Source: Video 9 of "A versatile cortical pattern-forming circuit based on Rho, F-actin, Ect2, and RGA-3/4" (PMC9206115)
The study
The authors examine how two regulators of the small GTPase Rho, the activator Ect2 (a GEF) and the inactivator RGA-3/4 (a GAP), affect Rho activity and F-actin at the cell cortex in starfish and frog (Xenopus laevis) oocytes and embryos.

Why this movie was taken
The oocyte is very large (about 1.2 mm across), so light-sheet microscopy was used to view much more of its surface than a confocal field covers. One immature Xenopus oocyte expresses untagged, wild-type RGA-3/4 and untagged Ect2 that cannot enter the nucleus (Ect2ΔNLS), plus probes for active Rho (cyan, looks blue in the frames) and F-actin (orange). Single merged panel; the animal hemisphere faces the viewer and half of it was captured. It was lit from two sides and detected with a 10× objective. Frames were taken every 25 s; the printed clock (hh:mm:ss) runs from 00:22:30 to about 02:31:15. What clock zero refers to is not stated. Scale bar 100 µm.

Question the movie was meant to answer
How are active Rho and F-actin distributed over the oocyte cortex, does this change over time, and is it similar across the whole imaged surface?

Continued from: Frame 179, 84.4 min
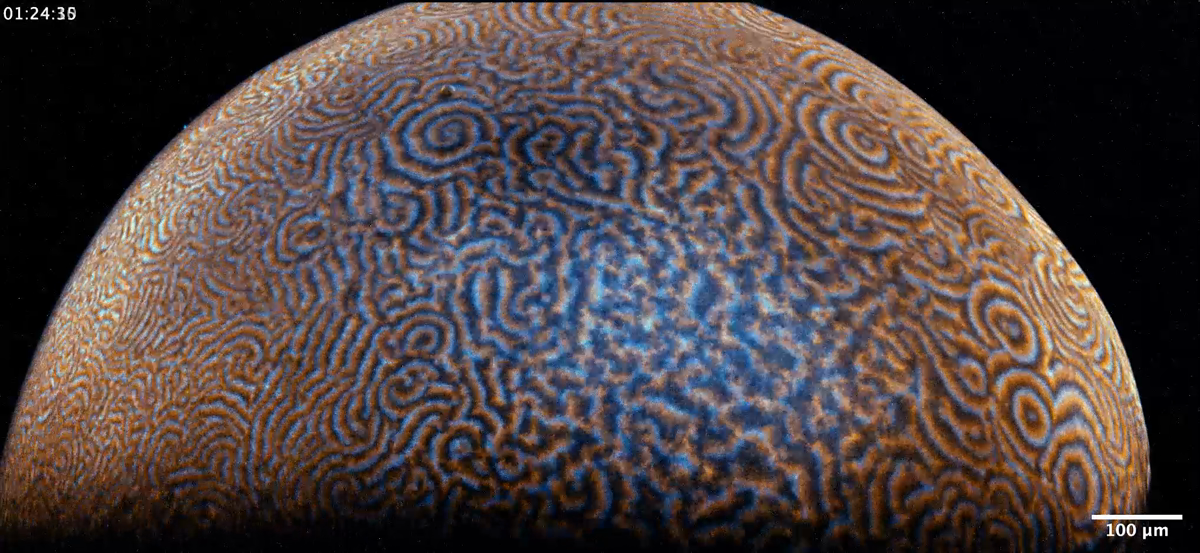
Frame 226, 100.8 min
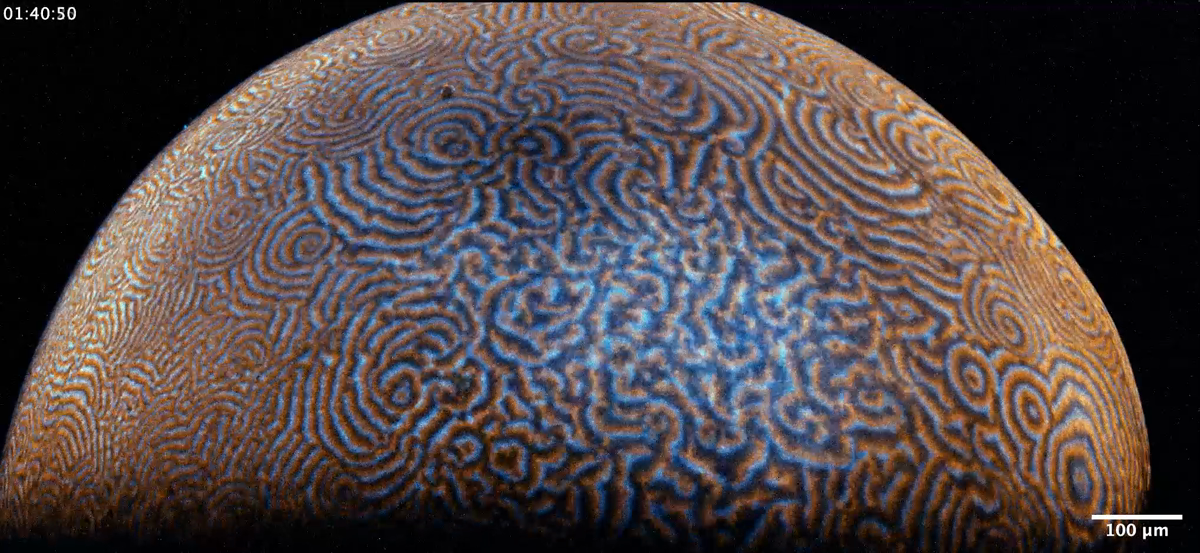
The oocyte's late-responding centre now sustains connected waves, while the surrounding cortex falls under fewer, larger wave sources. In the centre, broken patches join from the lower side and margins, where curved bands are clear by 92.8 min. By 100.8 min a crooked labyrinth reaches almost throughout, many bands pairing a Rho edge with an F-actin edge. Stronger coupling of Rho activation to actin and RGA-3/4 would explain the cleaner separation, but RGA-3/4 is not seen. Many free ends and sharp turns remain, so fronts there probably still break often.

Around it, the spiral near the top extends ordered arcs into formerly disordered cortex, and small curls beside the centre give way to one large nested set. In other excitable systems, faster-cycling sources take over slower neighbours. Cycle times here are compatible with that, though the differences are modest: about 155-160 s around the spiral and 150 s on the last-activated side, against roughly 170 s in the centre, with waves leaving the spiral outward. On the first-activated flank the two lower ring sets persist, but the upper one becomes an open spiral and a small set appears beside it by 90 min, so sources can reorganise.

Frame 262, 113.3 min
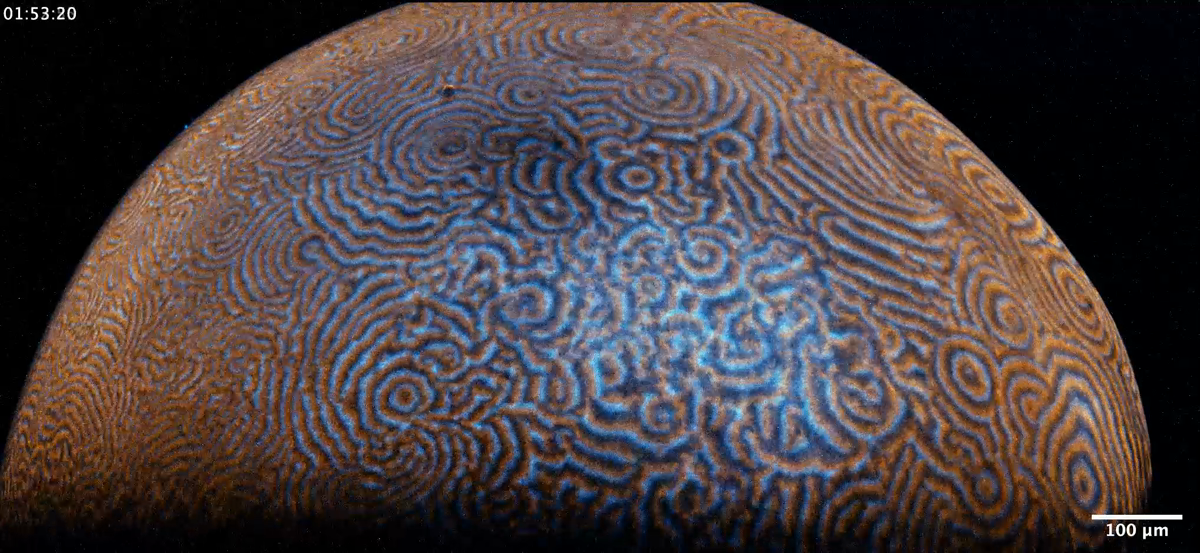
The oocyte's centre is beginning to generate its own rotating wave sources, rather than only broken, connected bands. In its upper part, a loose curl present by about 105 min becomes a clear spiral by 109 min and stays at that site to 113 min, gaining turns to reach roughly 65 µm across. Smaller curls form below it, and the crooked bands along the lower margin straighten into parallel arcs. Wave ends can now probably curl into recovered cortex and keep circling, which suggests that delayed inhibition through actin and RGA-3/4 has become more reliable there. Between the curls, Rho and F-actin still mix in short fragments, so the change remains incomplete.

Around the centre, sources keep consolidating. A compact ring set becomes established just above it by about 109 min. On the last-activated side, an open spiral appears as nearly closed rings, and ordered arcs replace the neighbouring tangle below. Closed rings could come from paired wave ends or a true focus; this sampling cannot tell.

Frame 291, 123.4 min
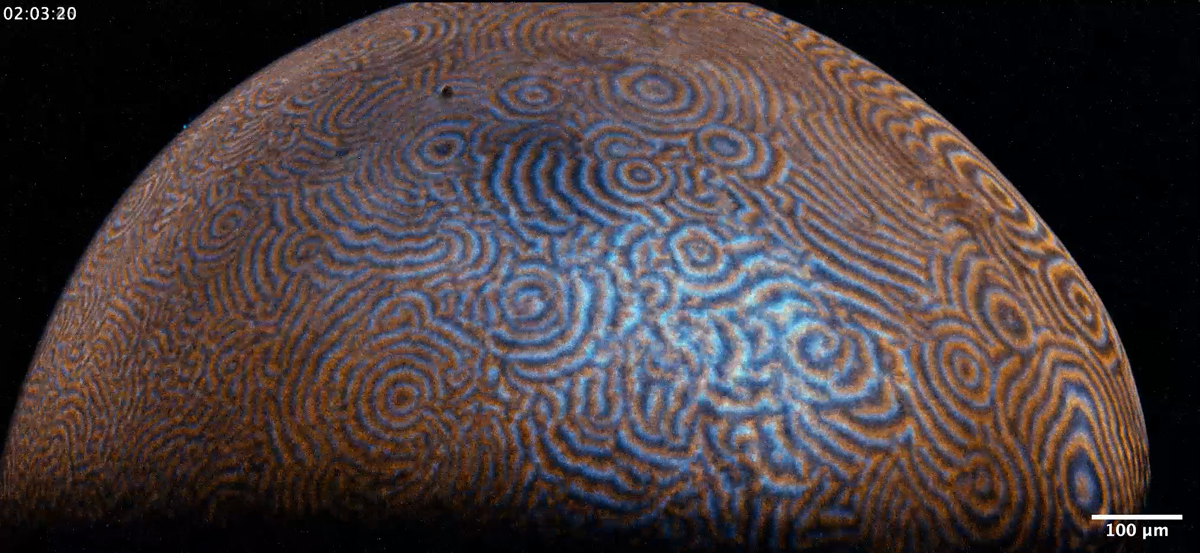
The oocyte's centre is becoming organised by its own wave sources. A curl on its last-activated side grows into a nested set by about 120 min and holds its site, now roughly 120-130 µm across. The upper spiral persists as compact rings. Lower down, toward the first-activated flank, the earlier curl gives way to an open spiral that is clear by about 120-122 min. Each source spreads ordered arcs into the tangle, as expected if delayed inhibition through actin and RGA-3/4 now lets wave ends circle reliably. Short, mixed Rho and F-actin fragments remain where their territories meet, probably because colliding waves still break.

Around the centre, the small curl near the compact rings gains turns, and long parallel arcs replace crooked bands beside them. Sources on the first-activated flank change little in place.

The waves are also speeding up from the edges inward. On the last-activated side the cycle shortens from about 150 s to 110-120 s, and the large ring set there sends its waves outward; much of the first-activated flank falls to about 127 s, while the centre still takes 150-160 s. Cortex outside the centre therefore recovers sooner, which would favour its sources where territories compete. Changed RGA-3/4 or actin turnover could cause this, but neither is seen.

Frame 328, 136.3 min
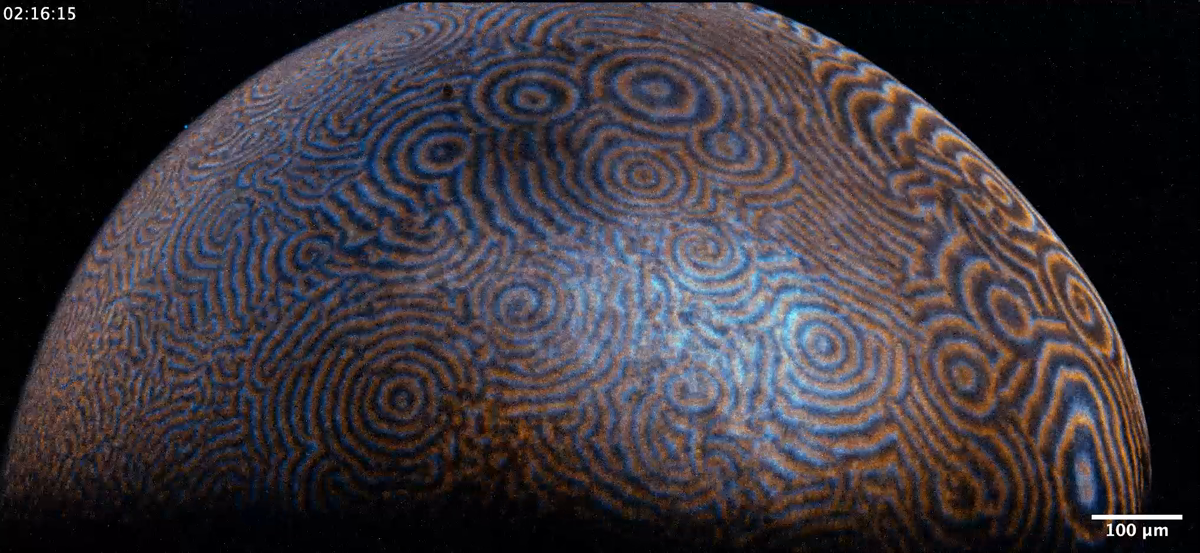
The oocyte's centre is now run mainly by its own wave sources, and larger sources are absorbing weaker neighbours. The centre's source nearer the first-activated flank, loosely coiled at 123 min, forms nearly closed rings by about 127 min and stays in place. A further curl appears below the centre by about 132-134 min. Between them, broad crooked bands give way to finer, closer arcs. The cycle in the centre shortens from about 155 s to roughly 135 s, with wave speed still near 0.2 µm/s, so the finer spacing comes from cortex that recovers faster and can carry more frequent waves. Some faint, mixed Rho and F-actin texture remains.

On the last-activated side, the large ring set absorbs a small curl above it and spreads regular rings over perhaps 300 µm. It is among the fastest sources in view, firing about every 103-109 s and sending almost all its waves outward, so it probably wins ground because each of its waves reaches a boundary before its neighbour's. Above the centre, the compact rings likewise replace an adjoining curl by about 127 min, with a slower cycle of about 135-145 s, so local differences matter too. The centre's upper rings reopen into a spiral by about 132 min, which favours a circling wave end over a fixed focus there.

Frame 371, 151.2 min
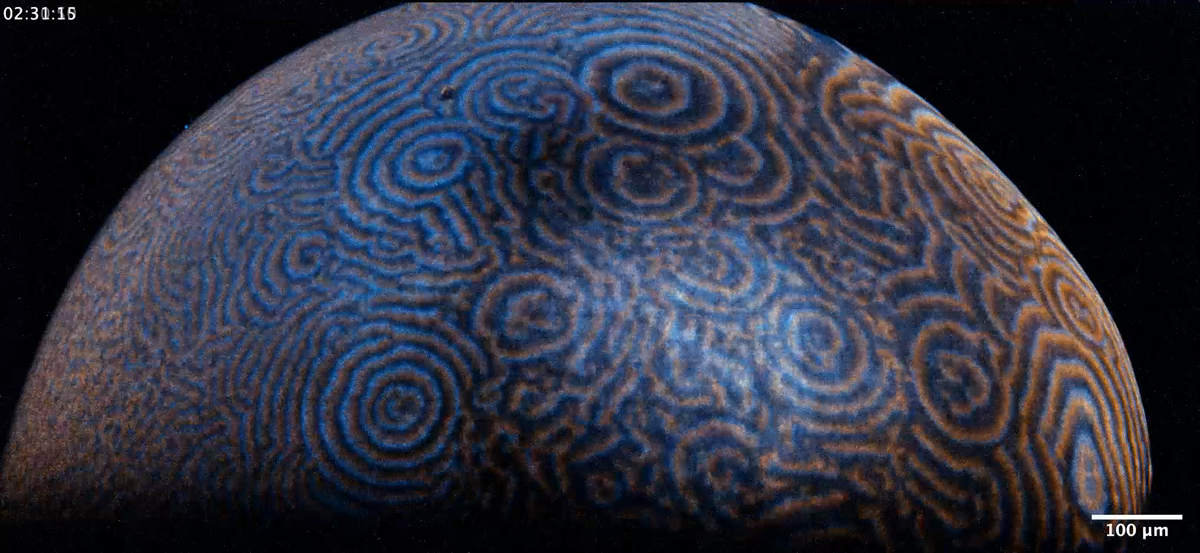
The oocyte's waves are still running, but the steady ordering I described earlier is partly reversing. Around and in the centre, bands become broader and more widely spaced, and several sources keep their sites while their cores open and scramble. The centre's source on its last-activated side loosens from a tight spiral at 136 min to wide rings around a broken core by about 149 min. A source near the top begins breaking at its core by about 144 min, followed by the compact rings above the centre. The finer arcs across the centre and beside those rings fragment into short, crooked bands.

The cycle explains only part of this. It lengthens on the first-activated flank and near the top, from about 125 to 150 s, and at the centre's loosening source, from about 110 to 135 s, as slower recovery would produce. The centre's other two sources instead cycle at 110-120 s, faster than before, yet still break up. There the Rho waves stand out less from the background, so weaker excitability is likelier than slow recovery. Excess RGA-3/4, light damage or ageing could be responsible; none is tested. F-actin signal also falls relative to Rho over the upper and last-activated cortex, although bleaching or optics could contribute.

The large last-activated ring set stays regular, though its rings also spread apart. One first-activated ring set enlarges and displaces its upper neighbour by about 149 min, while its own core becomes irregular.

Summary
In this oocyte, cytoplasmic Ect2 can activate Rho at the cortex, and Rho promotes F-actin assembly. From other work, Rho activation feeds back on itself, while actin recruits RGA-3/4, which switches Rho off after a delay. The movie fits this circuit: in the waves F-actin follows Rho by about 30-40 s within a cycle of roughly 95-175 s. Neither regulator is visible.

The cortex showed no resolvable waves at 22.5 min. From about 23 min, an activation front crossed it, at first above 1 µm/s, slowing to 0.4-0.5 µm/s by 40 min and speeding up again to about 1 µm/s at the end; no quiet cortex remained in view after about 48 min. Ahead of the front both F-actin and Rho fell; at the front Rho rose first, then F-actin, and the two separated into patches and bands. The centre responded weakly, cycling regularly only from about 60 min and forming short bands by about 82-84 min.

From 54 to 136 min, disordered bands gave way to spirals and rings at lasting sites. Cycles first lengthened to about 150-175 s over much of the cortex, then shortened from the flanks inward to about 100-140 s. By 151 min many bands were broader and several cores had scrambled. Cycles had lengthened again on the first-activated flank and near the top, but not in most of the centre, while the large last-activated ring set stayed regular.

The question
Active Rho and F-actin form alternating, often paired bands across nearly the whole visible cortex, and their distribution changes greatly with time. The movie answers this clearly: 22.5 min shows no waves, 40.2 min the advancing front, 51.7 min widespread bands around an unpatterned centre, and 100.8 min waves almost everywhere.

The surface is similar in kind of behaviour but not in timing, spacing, rhythm or order. At about 123 min the last-activated side cycles every 110-120 s and the centre every 150-160 s. At 100.8 min the centre is a labyrinth among spirals; at 151.2 min it has its own sources. The answer is partial for amplitude, because lighting and curvature affect intensity, and for the unseen hemisphere. This movie has no control, but in the paper's companion recordings uninjected and RGA-3/4-only oocytes stay quiet, Ect2 alone gives weak, irregular flicker, and only the two together give regular waves.

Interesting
1. F-actin falls by roughly three quarters or more ahead of the front over most of the cortex, half gone about five minutes before ignition over much of the surface, and the Rho probe loses about a third to more than a half, starting earlier. On the far flank F-actin first rises by about half. Falling Rho may let the actin disassemble, and low actin may release a brake by lowering RGA-3/4 recruitment. The sequence is fairly certain; its cause is not. Stabilising actin locally, or imaging tagged RGA-3/4, would test whether clearing is needed.

2. Activation and patterning sweep separately, by two to three minutes in some regions and five to six on the last flank. The front moves several times faster than the later waves, which travel at only about 0.1-0.2 µm/s, so it may follow a cell-wide signal. Its speed is in the range of Cdk1 trigger waves in frog egg extract, about 60 µm/min [PMC11237086], but that link is speculative. Local illumination could also trigger it. A Cdk1 sensor or inhibitor, and varied light dose, could separate these.

3. The centre lags by tens of minutes, and many bands later broaden as cores break. Regulator levels may differ by place and change over time. The patterns are clear, the explanation uncertain: the late change slows some regions but leaves others fast and weak. Tagged Ect2 and RGA-3/4, and reduced light exposure, would test it.

